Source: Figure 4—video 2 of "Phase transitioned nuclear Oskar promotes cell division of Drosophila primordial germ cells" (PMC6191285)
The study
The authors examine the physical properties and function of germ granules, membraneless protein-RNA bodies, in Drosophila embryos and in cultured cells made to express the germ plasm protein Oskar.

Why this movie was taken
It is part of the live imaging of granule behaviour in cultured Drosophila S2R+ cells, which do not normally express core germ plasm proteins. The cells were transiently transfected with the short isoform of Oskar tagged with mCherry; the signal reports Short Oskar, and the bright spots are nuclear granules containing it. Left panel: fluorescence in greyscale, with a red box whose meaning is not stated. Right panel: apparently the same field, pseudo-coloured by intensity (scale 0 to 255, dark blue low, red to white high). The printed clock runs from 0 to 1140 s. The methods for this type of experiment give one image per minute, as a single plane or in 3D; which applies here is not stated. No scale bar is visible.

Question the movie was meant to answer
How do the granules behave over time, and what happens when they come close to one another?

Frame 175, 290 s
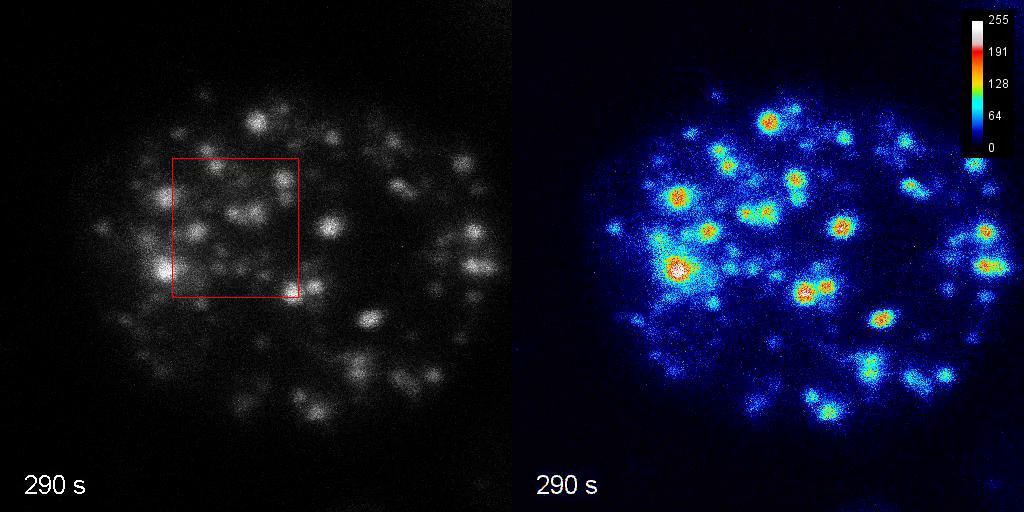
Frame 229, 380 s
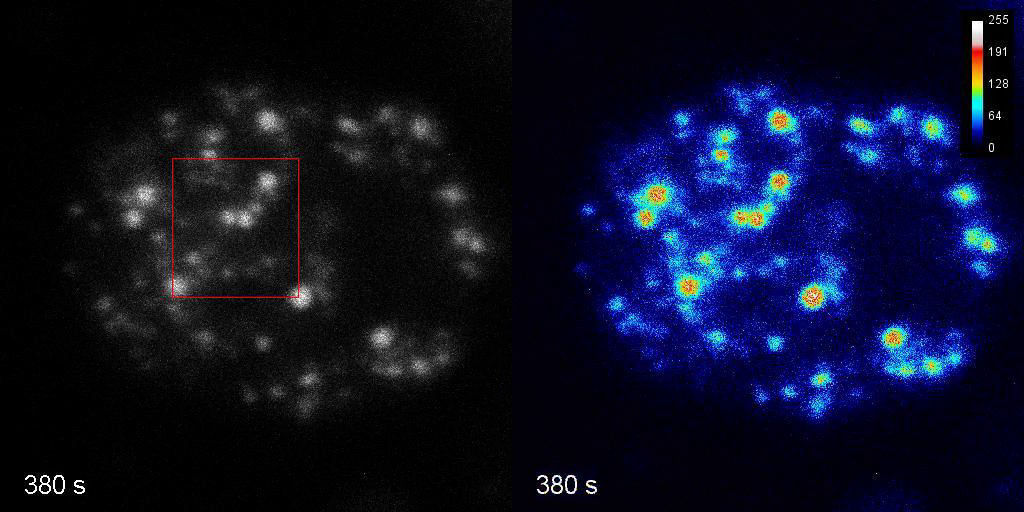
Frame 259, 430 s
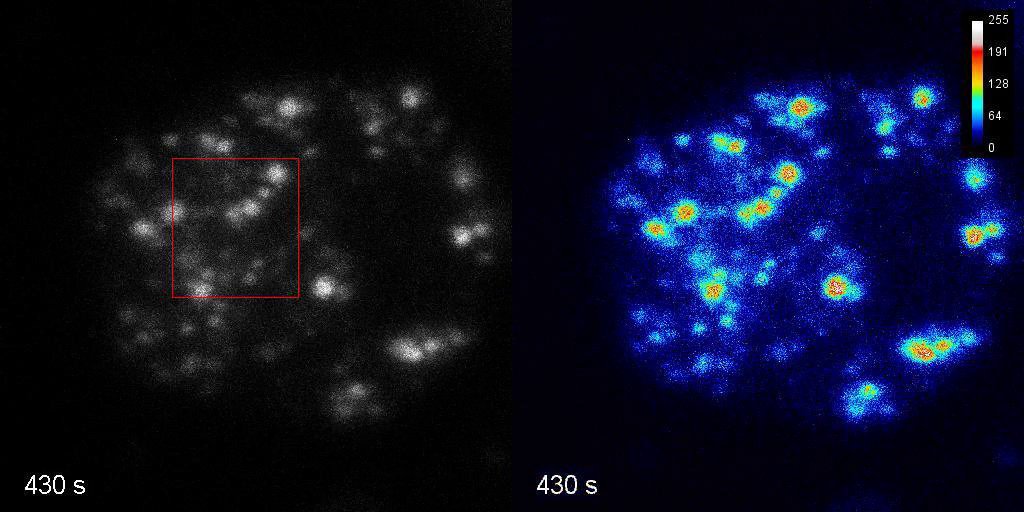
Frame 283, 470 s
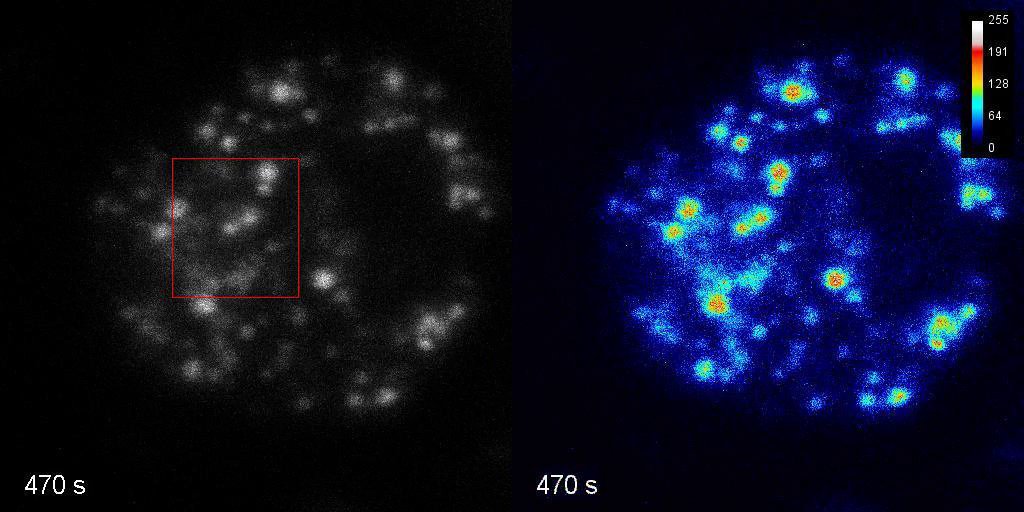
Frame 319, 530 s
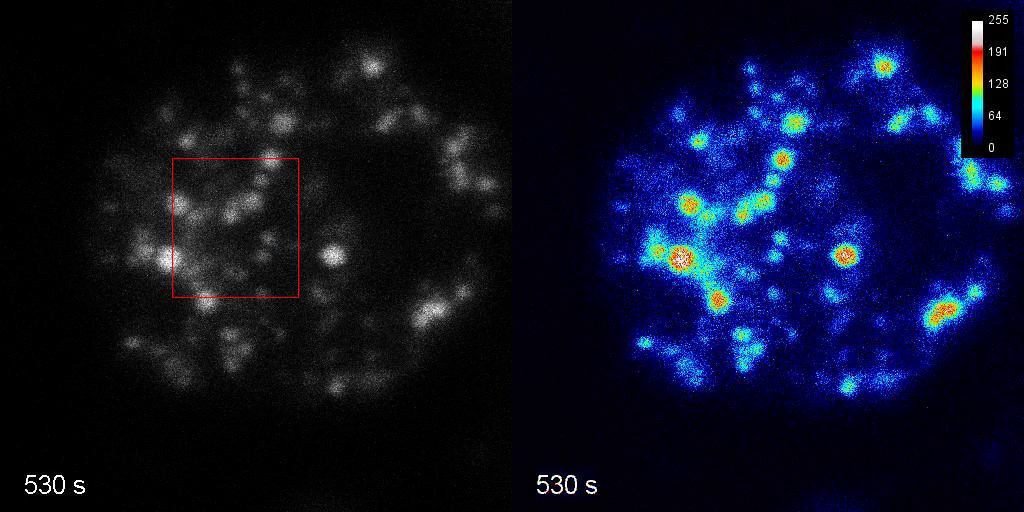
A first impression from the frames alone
Border granules counter-rotate about the chain, so nuclear motion is not rigid in-plane turning. Seen: at about 290 s these three granules lie almost in a straight line. By about 630 s the upper and the lower one have both swung toward the Oskar-poor region relative to the middle one, so the line has become an arc around that region. By eye, the lower granule keeps a roughly constant distance from the middle one (within about 10%) while its direction swings by some tens of degrees and partly returns by 840 s. The upper granule swings the opposite way, and its distance is less constant. Follows geometrically: a rigid rotation in the image plane would turn both directions the same way. Inference: the border bends, as if the Oskar-poor body rounds up or pushes outward and chromatin acts as a flexible scaffold. Out-of-plane rotation with granules at different depths is the main alternative. This weakens the notes' reading of plain rotation.

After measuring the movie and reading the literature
Uneven turning, with one granule slipping against it
Three bright granules do go from a near-straight line to an arc, because much of this one nucleus turns by about 25 to 30 degrees while one granule near its upper edge shifts the other way and the left part hardly turns; whether anything bends the border was not tested.

The first reader saw three granules beside the Oskar-poor region change from a near-straight line to an arc, concluded that the motion is not a rigid turn in the plane, and suggested that the border bends. This is one nucleus and one event; no other movie could test it.

The observation holds. Seen from the middle granule, the lower one turned 34 degrees counter-clockwise and the upper one 35 degrees clockwise between 290-340 s and 600-650 s; without the noisy start the values are 27 and 22. The lower distance varies little (CV 6%), the upper more (15%). The lower granule later swung back. Overlays show no swap to about 680 s.

The interpretation holds in part. That the motion is not a rigid in-plane turn is supported: the upper granule ends 59 px from where a block of four others would carry it, and that block still leaves 11 px. That plain rotation is thereby weakened is supported only for part of the nucleus. I registered images with the upper granule masked: right, bottom and top turned 25 to 29 degrees counter-clockwise, the left did not turn (-2), so 3 of 4 sectors share the rotation. At 10 s steps the top fell to 14. A synthetic turn of 33 degrees was recovered as 31-33 and no turn as at most 3.7. Of granules tracked about the middle one, 3 of 4 turned counter-clockwise, or 2 of 3 if the insecure left granule is dropped. Outer kymograph ridges agree; mid-radius ridges agree in only 3 of 8. So a partial rotation carries the lower granule, and the upper one moves against it.

The cause is untested. A single rigid 3D rotation fits five tracks to about 3 px, but fits a simulated slipping granule as well, so it cannot decide. It needs the upper granule more than 100 px away in depth though it stays sharp, which argues mildly against tilt only if this is one plane; the paper does not say. Depth changes do occur, as the lower granule leaves focus at 810-820 s. Border bending is neither shown nor excluded: there is no nucleolar or chromatin marker, and my dark-area mask is crude, but turning at the right and bottom is not what bending of the left border alone predicts.

The paper uses this movie only to say that not all granules fuse; Figures 3 and 4 and their supplements do not show the motion. Mixed rotation, deformation and particle motion in nuclei is long known and corrected for (PMC535927). What remains new is this instance, of low interest.

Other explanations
(a) One rigid 3D rotation including tilt, with U and perhaps the left part at other depths (about 30% as sole cause). For: rank-3 residual 1.5 px and metric 3D fit 3.0 px against 5.6 px planar for five tracks, with noise 1.6-4.7 px; L is lost at 810-820 s and sharp again at 830-850 s. Against: the fit puts U about 125-140 px away in depth although U stays about as sharp (FWHM 20 against 16-18 px); with a stronger depth penalty the error is 5.0 px. Whether it is one plane or a projection is unstated. The test has no power: a simulated slipping granule is fitted too (1.2 px). (b) The dark body rounds up or pushes out and bends the border (about 10%). For: upper and lower border granules do move oppositely and motion is not rigid in the plane. Against: right, bottom and top without U also turn, which a bending left border does not predict; a crude dark-area mask shows no trend (11,000-20,000 px; unstable, so weak evidence). Not directly testable here. (c) Identity swap (about 5%): overlays show none in 290-680 s and the sign survives removal of the noisy start.

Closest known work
Nearest opened: PMC535927 (passages). It tracks nuclear particles in 4D and states that translocation, rotation, size change and local deformation overlay particle motion and must be corrected by rigid, affine or thin-plate registration. Same: particle motion mixed with nuclear rotation and deformation. Differs: other particles, 3D stacks, corrected tracks; it did not see drastic local deformation. Left as new: only this instance in one Oskar-expressing S2R+ nucleus. PMC10022681 (abstract passage): chromatin motion locally confined yet coherent across the nucleus; no condensate slip. PMC12254321 (search abstract, not opened): chromatin heterogeneity and nuclear condensates. That nuclei of cultured cells rotate is from memory; searches found no specific paper.

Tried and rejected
Against my reading: (1) the left sector shows no rotation by registration (-1.8 and -1.5 deg). (2) Kymograph ridges, 17 seeds: 9 of 9 outer seeds are positive (+4 to +55 deg) but merge into 4 end points; of 8 mid-radius seeds only 3 are clearly positive (+16, +48, +32), 3 are near zero (+2, -7, -1) and 2 negative (-19, the U streak, and -37). Seeds 45, 112 and 130 end on one streak, so these are not independent counts. (3) Integer-step sector correlation: 7 of 12 sectors +22 to +41, the others +3, +8, +3, -12, +15; small shifts round to zero and the outline centre drifts. (4) The third Viterbi tracker gave E 0, N +6 and C2 +11 deg about M, with E and several rim tracks jumping or merging. Only 3 of 33 seeds passed both reverse-tracking checks: L, M, C1. A tracker with a global-shift prior lost U; two Viterbi versions failed; a first 3D fit gave no output. Rank and 3D rigidity tests have no power.

